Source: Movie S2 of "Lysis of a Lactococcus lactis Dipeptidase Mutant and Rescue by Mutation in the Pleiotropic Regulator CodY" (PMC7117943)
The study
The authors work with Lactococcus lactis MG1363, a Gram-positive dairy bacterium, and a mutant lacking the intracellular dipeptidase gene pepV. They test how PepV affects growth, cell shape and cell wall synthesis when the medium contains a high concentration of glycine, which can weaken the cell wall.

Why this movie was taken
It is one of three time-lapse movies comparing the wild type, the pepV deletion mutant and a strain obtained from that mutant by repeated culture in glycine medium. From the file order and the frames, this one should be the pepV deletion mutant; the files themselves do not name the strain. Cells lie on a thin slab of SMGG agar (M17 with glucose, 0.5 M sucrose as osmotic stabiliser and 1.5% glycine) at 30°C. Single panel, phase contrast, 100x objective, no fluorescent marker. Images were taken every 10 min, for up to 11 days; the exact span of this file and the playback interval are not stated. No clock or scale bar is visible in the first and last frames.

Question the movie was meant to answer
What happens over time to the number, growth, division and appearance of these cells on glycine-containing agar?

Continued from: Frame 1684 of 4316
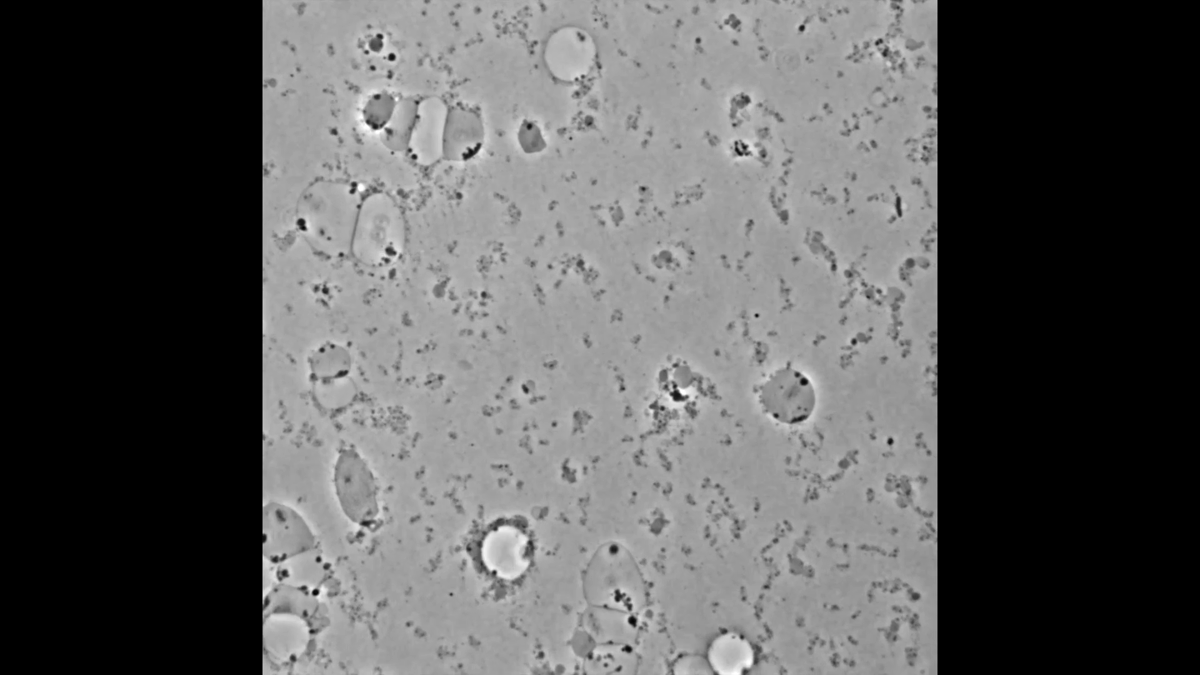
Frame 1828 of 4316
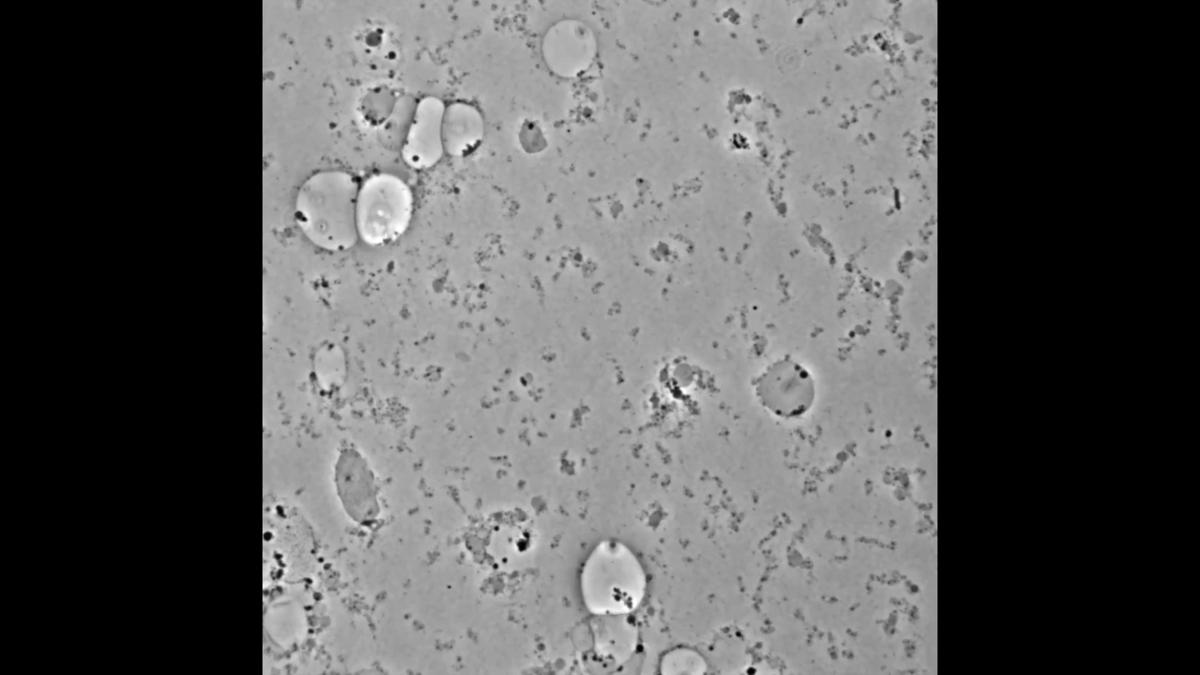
The swollen cells become tense, optically thin sacs, and several then rupture. The bright body in the debris ring and the bright sphere at the bottom edge vanish early, leaving dark foci or remnants. At the left edge one large cell breaks down to granules and its bright neighbour disappears, and a bright focus-rich body at the bottom is lost late, so extreme brightening can precede lysis; my last note underplayed that risk. It is not immediately fatal, as the squeezed cell in the row of four stays bright throughout.

Later, the large pointed cell near the bottom edge, both members of the left pair and the right-hand cell of the row brighten and round up. Slow drying of the agar could contribute, but the staggered timing suggests that each envelope fails or adjusts on its own.

The survivor of the burst largest sphere goes further: from bright it turns abruptly grey and dark-speckled, darker than the agar, then brightens again within about 30 movie frames (roughly 2 h) at nearly constant diameter. Solute or water must have crossed its membrane both ways, perhaps through a leak that resealed. Lower on the left, two stacked bodies become one faint oval, through merging or rupture of one partner. The dense oval nearby barely changes. Compartments are being lost, and none visibly divides.

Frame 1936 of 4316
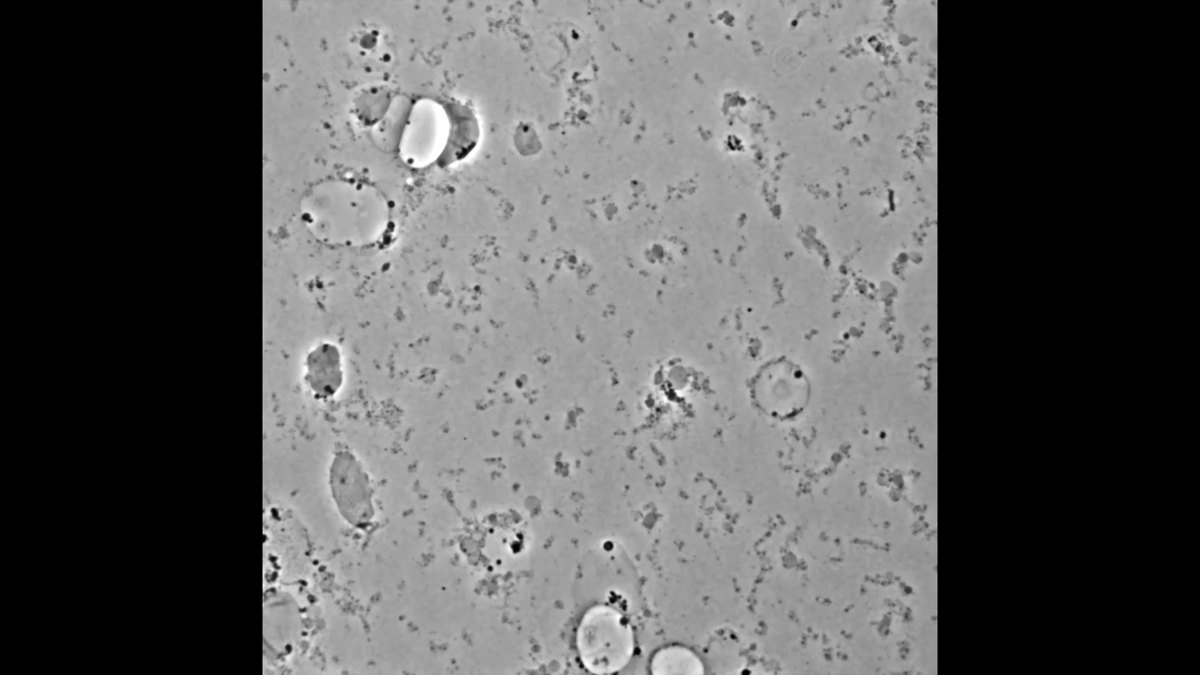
The swollen cells are still being lost, and their neighbours relax into the space left behind. In the left pair, both bodies give way to one bright oval that keeps the left cell's foci but is smaller than their joint area, so the right cell probably ruptured and the left spread; merging with loss of contents is possible. The pointed cell near the bottom edge bursts, and the body below stretches upward. The survivor of the burst largest sphere fades and collapses into a folded envelope, so any resealing was temporary.

In the row of four, the right-hand cell fades to match the agar, then turns dark and wrinkled while its bright neighbour bulges into it. The small oval on the lower left follows the same sequence, whereas the isolated sphere pales, darkens, then pales again. Sucrose leaking in and water leaving could cause this darkening; it need not mean regrowth. Several cells darken at about the same time, so a shared osmotic change may contribute, which weakens my argument for purely independent envelope behaviour. None divides.

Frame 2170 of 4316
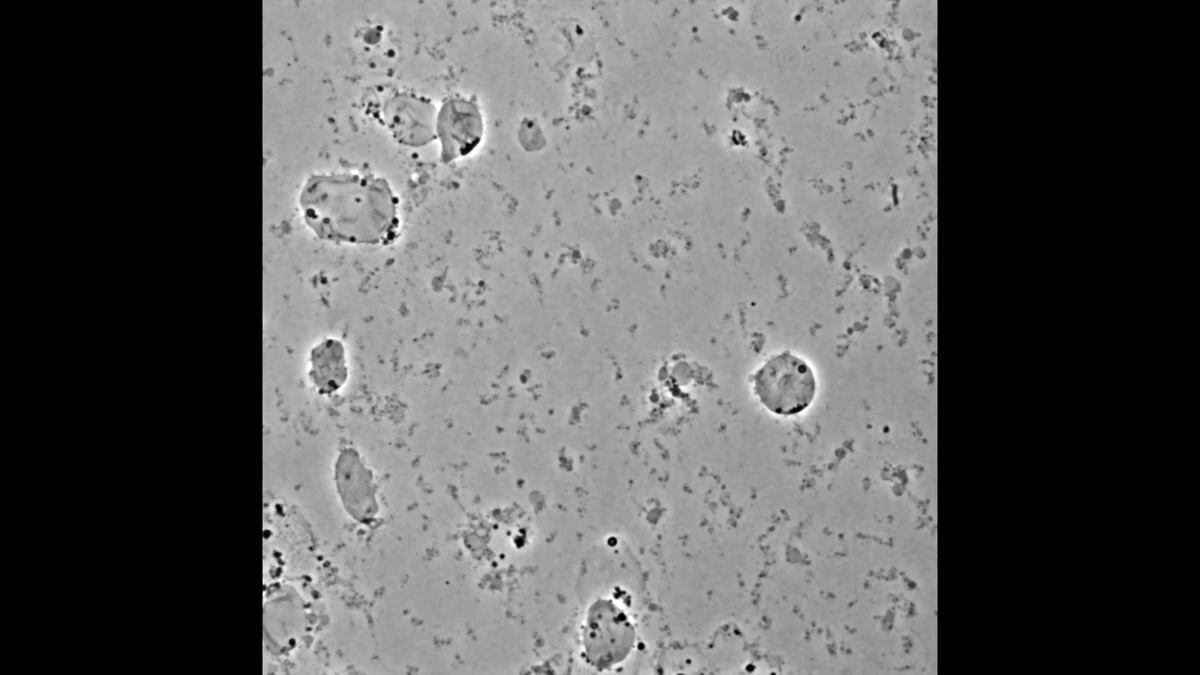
The last tense sacs are going slack, and the population then becomes nearly static. The isolated sphere darkens first. The large oval on the left and the lower bright cell follow, fading to match the agar before turning dark, while the bottom-edge cell disappears. In the row of four, one of the two pale middle compartments is lost early and the remaining one rounds, so rupture or merging is possible. That body then fades into a folded envelope as the leftmost cell breaks down to granules.

The isolated sphere and large oval darken without much shrinkage, so sucrose entering through a failing membrane probably explains this better than water loss alone. Folds and angular edges suggest lost turgor. The later stillness fits dead, equilibrated envelopes, perhaps with some residual wall, though dormancy cannot be excluded.

Because failing cells also go from pale to dark, my early use of that sequence as evidence of synthesis was too strong. None divides.

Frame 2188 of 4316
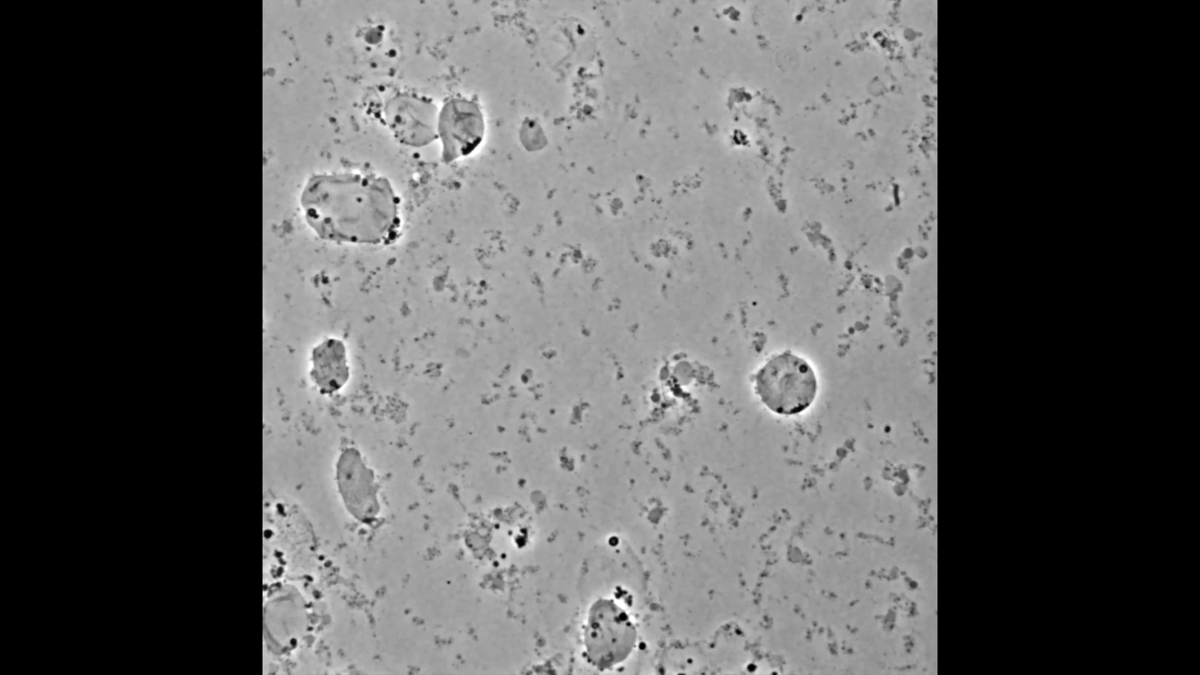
The swollen cells and ghosts do not visibly change over this short interval: none grows, divides, ruptures or regains turgor. The large oval keeps its angular outline and the collapsed envelopes keep the same folds, while the isolated sphere stays round and moderately dark. The whole field shifts slightly together, so this is not cell movement.

The dark foci also hold their places relative to each envelope. They are probably attached to the membrane or pinned by collapsed material rather than floating freely in fluid, although slow motion could be missed at this sampling rate.

This stillness fits envelopes that have equilibrated with the sucrose medium and no longer do osmotic work. It is weak evidence of death, however: 11 days at 10-min intervals gives only about 1,600 images, so these 18 movie frames probably cover little more than an hour, and a dormant or very slow cell would look the same.

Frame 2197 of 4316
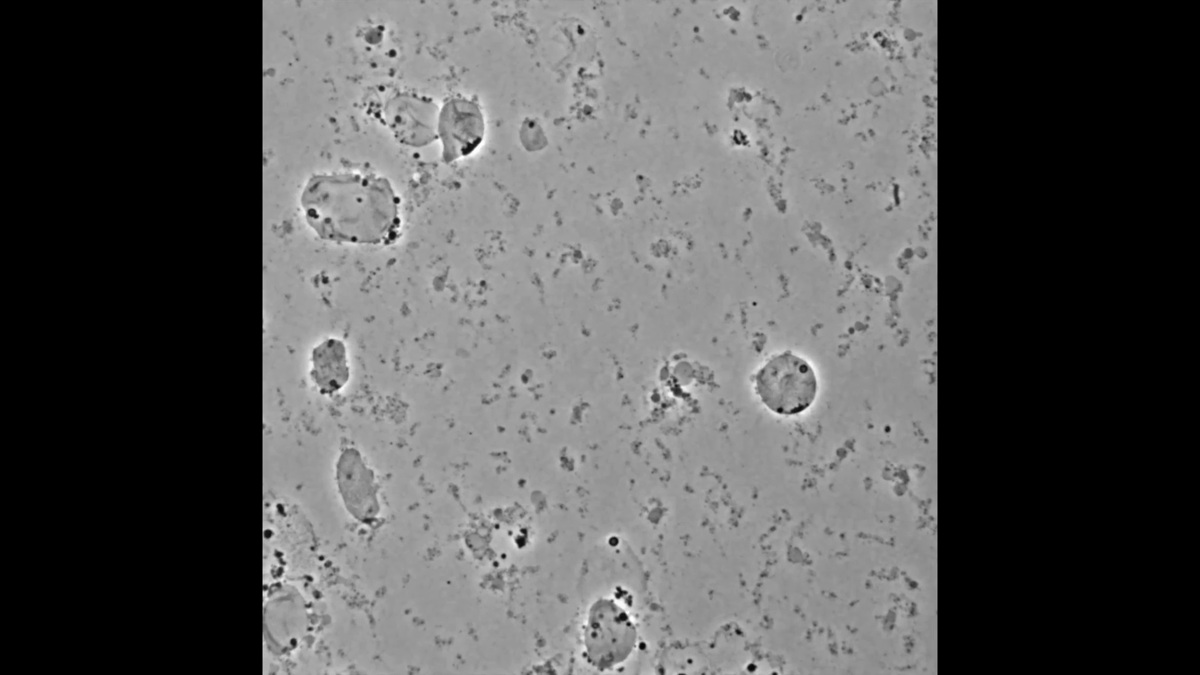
The swollen cells and ghosts show no visible change: none grows, divides, refills or breaks up. The two adjoining collapsed envelopes keep the same creases, the large oval keeps its corners, and the dark foci stay in place. At the estimated image rate these nine movie frames cover only about half an hour, so the stillness adds little evidence for death over dormancy.

The creases do say something about the envelope. A free fluid membrane with spare area would be expected to flicker or round up, so folds that hold their shape suggest something stiffens it, perhaps residual peptidoglycan, adsorbed debris or contact with the agar. Phase contrast cannot tell these apart. The isolated sphere remains round without such folds, but roundness alone does not show that it still holds turgor or is alive.

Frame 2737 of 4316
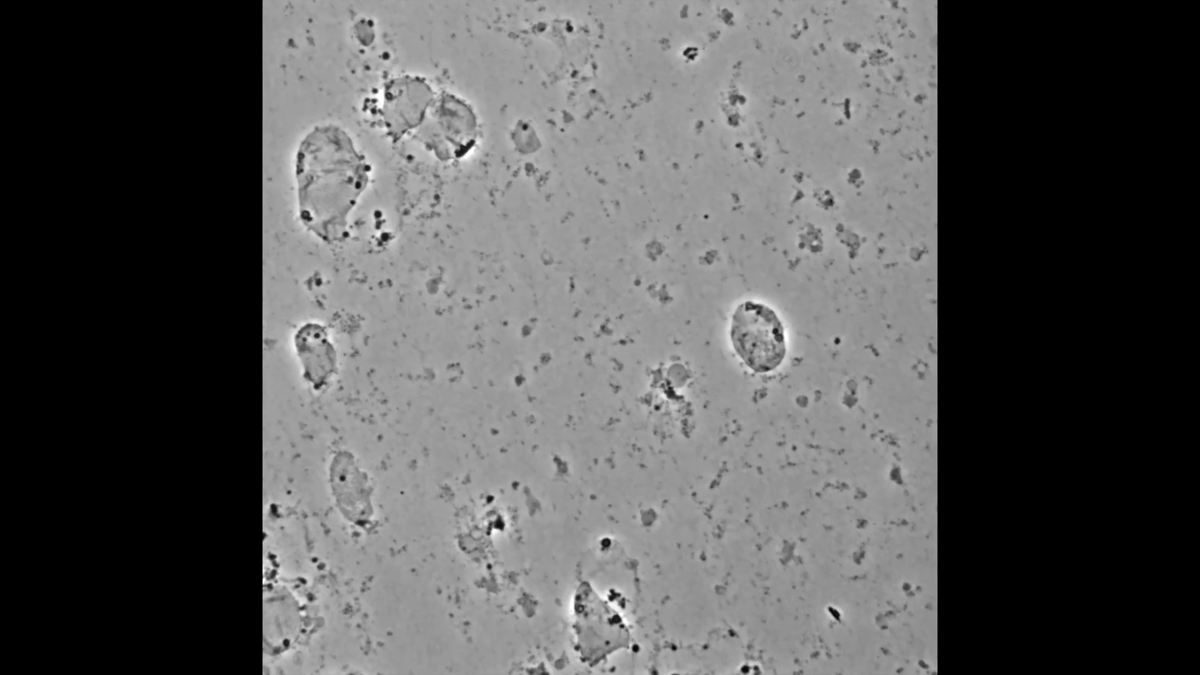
The remaining envelopes are mostly slack and dragged passively, after one brief exception. In the adjoining collapsed pair, the left member soon becomes brighter than the agar and its upper edge smooths, then after about 70 movie frames (roughly 4 h) it is grey again with its fold still visible. Its contents probably took up water or lost solute for a while, so its membrane may still have been partly selective; a change in the surrounding film is possible. No growth follows.

The later motion is mechanical. Ghost fragments across the field move by nearly the same distance and direction, about eight starting cell lengths, while other fragments and several large envelopes near them barely move; toward one side intermediate shifts occur. Two layers are therefore probably slipping past each other, with some deformation of the gel. The isolated sphere becomes an oval elongated roughly along the slip direction, and the large oval lengthens in much the same direction and peels away from a cluster of dark foci, as if gripped on both faces. A taut sac would resist this, which suggests low turgor. The bottom cell collapses into a triangle, apparently pinned at its corners.

In the former sphere the foci rearrange and the interior becomes mottled, so foci are not permanently fixed to the envelope. No cell divides.

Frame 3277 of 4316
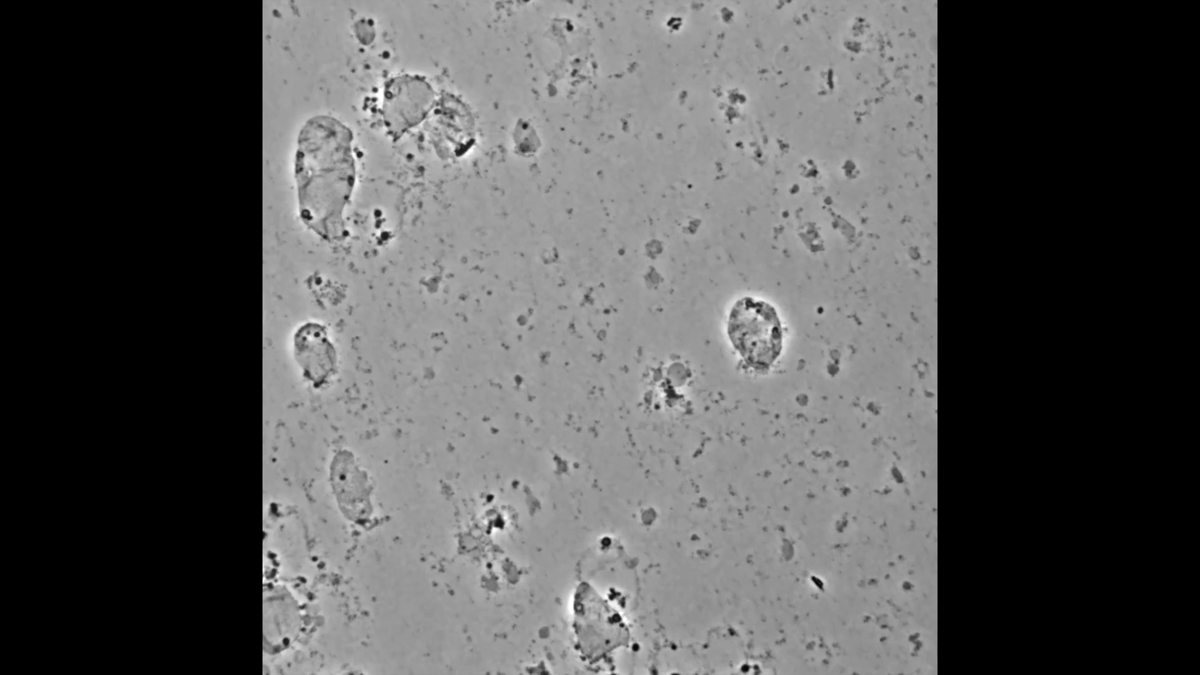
The remaining envelopes behave as passive, unevenly anchored material. In the adjoining collapsed pair, the right member crumples early and its smooth interior breaks into folds and granules, probably as a weakened membrane or residual wall gives way. Little then changes until late in the interval.

The late change is mechanical: the slip resumes. Many ghost fragments shift together by the same distance and direction, about two starting cell lengths, while the large envelopes and other fragments stay put. Some remains are probably sticking to the agar and others to the glass. The large oval loses its side bulge, leaves a dark focus outside and stretches along the slip direction, as if gripped on both faces. A fragment now lies over or under the small envelope beside the pair, so the new dark spot there is not a new internal body; the envelope's own focus stays where it was.

The former sphere keeps its mottled internal pattern. A clump of ghost material slides up to its lower edge with the moving layer, so the granules collecting there do not show breakdown of the cell. No cell grows or divides.

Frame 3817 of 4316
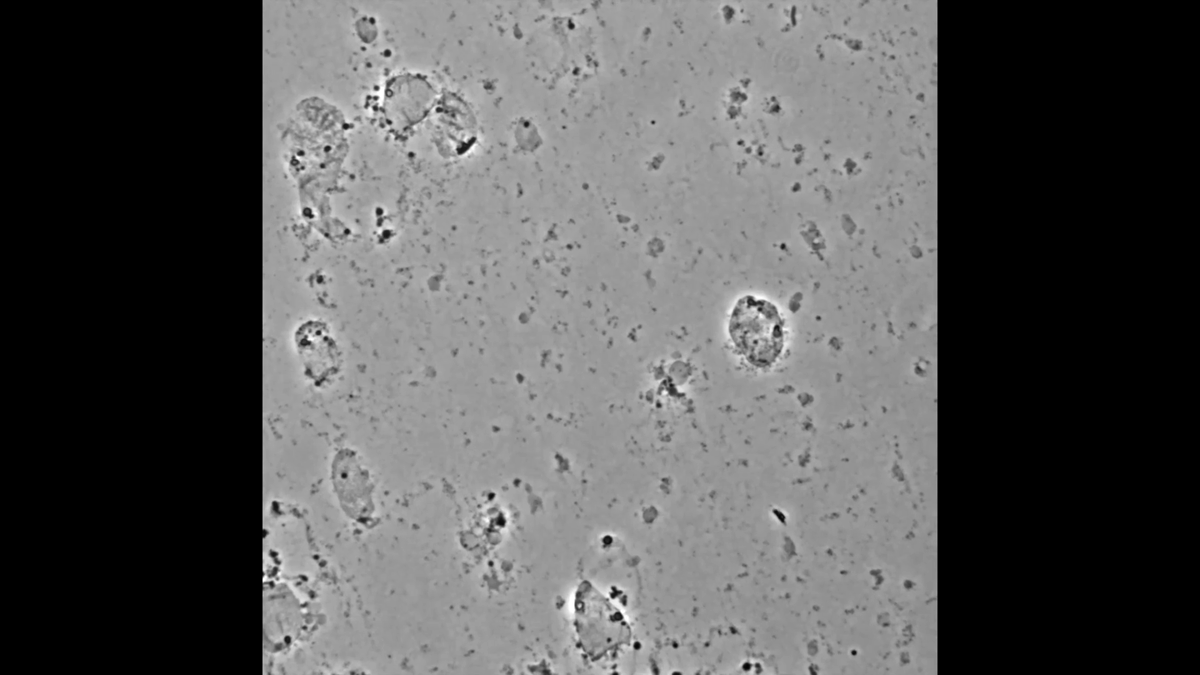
The largest remaining envelope is torn apart mechanically, probably by continued slip between the glass and agar. Scattered ghost fragments keep creeping in a shared direction while others stay fixed. The large oval's upper part is drawn the same way as its lower end stays pinned, so its side curves inward into a waist. Then, fairly abruptly, its smooth outline gives way to a mottled patch with scattered dark foci and a folded strip, which frays further. The pieces neither round up nor disperse, which suggests weakened, adherent material rather than a fluid, pressurised membrane. Residual wall or dried protein could hold it together.

Later, the smaller oval below also turns granular, possibly from membrane breakdown. The mottled former sphere and the collapsed pair change little. The fragment that had overlain the small envelope beside that pair slides off its side with the moving layer, leaving the envelope with only its original focus. No cell grows or divides.

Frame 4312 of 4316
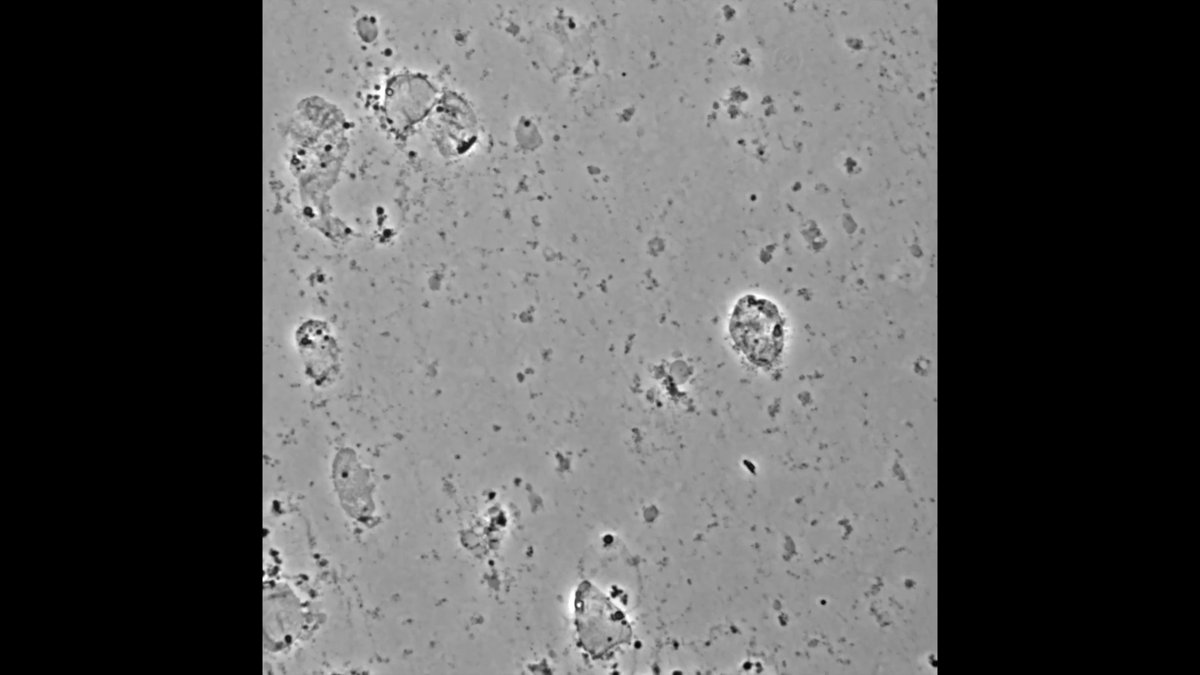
The remaining *L. lactis* envelopes end the movie as inert remains, with only material around them moving. Ghost fragments, a dark rod and several dense dots all drift by the same amount and direction, about five starting cell lengths in uneven steps with pauses, while the large envelopes and other fragments stay fixed. This supports two layers slipping past each other; independently motile or growing cells would not keep their spacing.

Pieces near the torn oval are carried off, and its hanging strip looks slightly thinner, but its mottled body holds together. The mottled former sphere keeps its internal pattern, and granules still line its lower edge while loose fragments slide past. The small envelope beside the collapsed pair keeps its single focus in place.

No cell regrows, divides or founds a colony. Early swelling therefore added volume but never visible offspring, although phase contrast cannot show whether any remnant is viable.

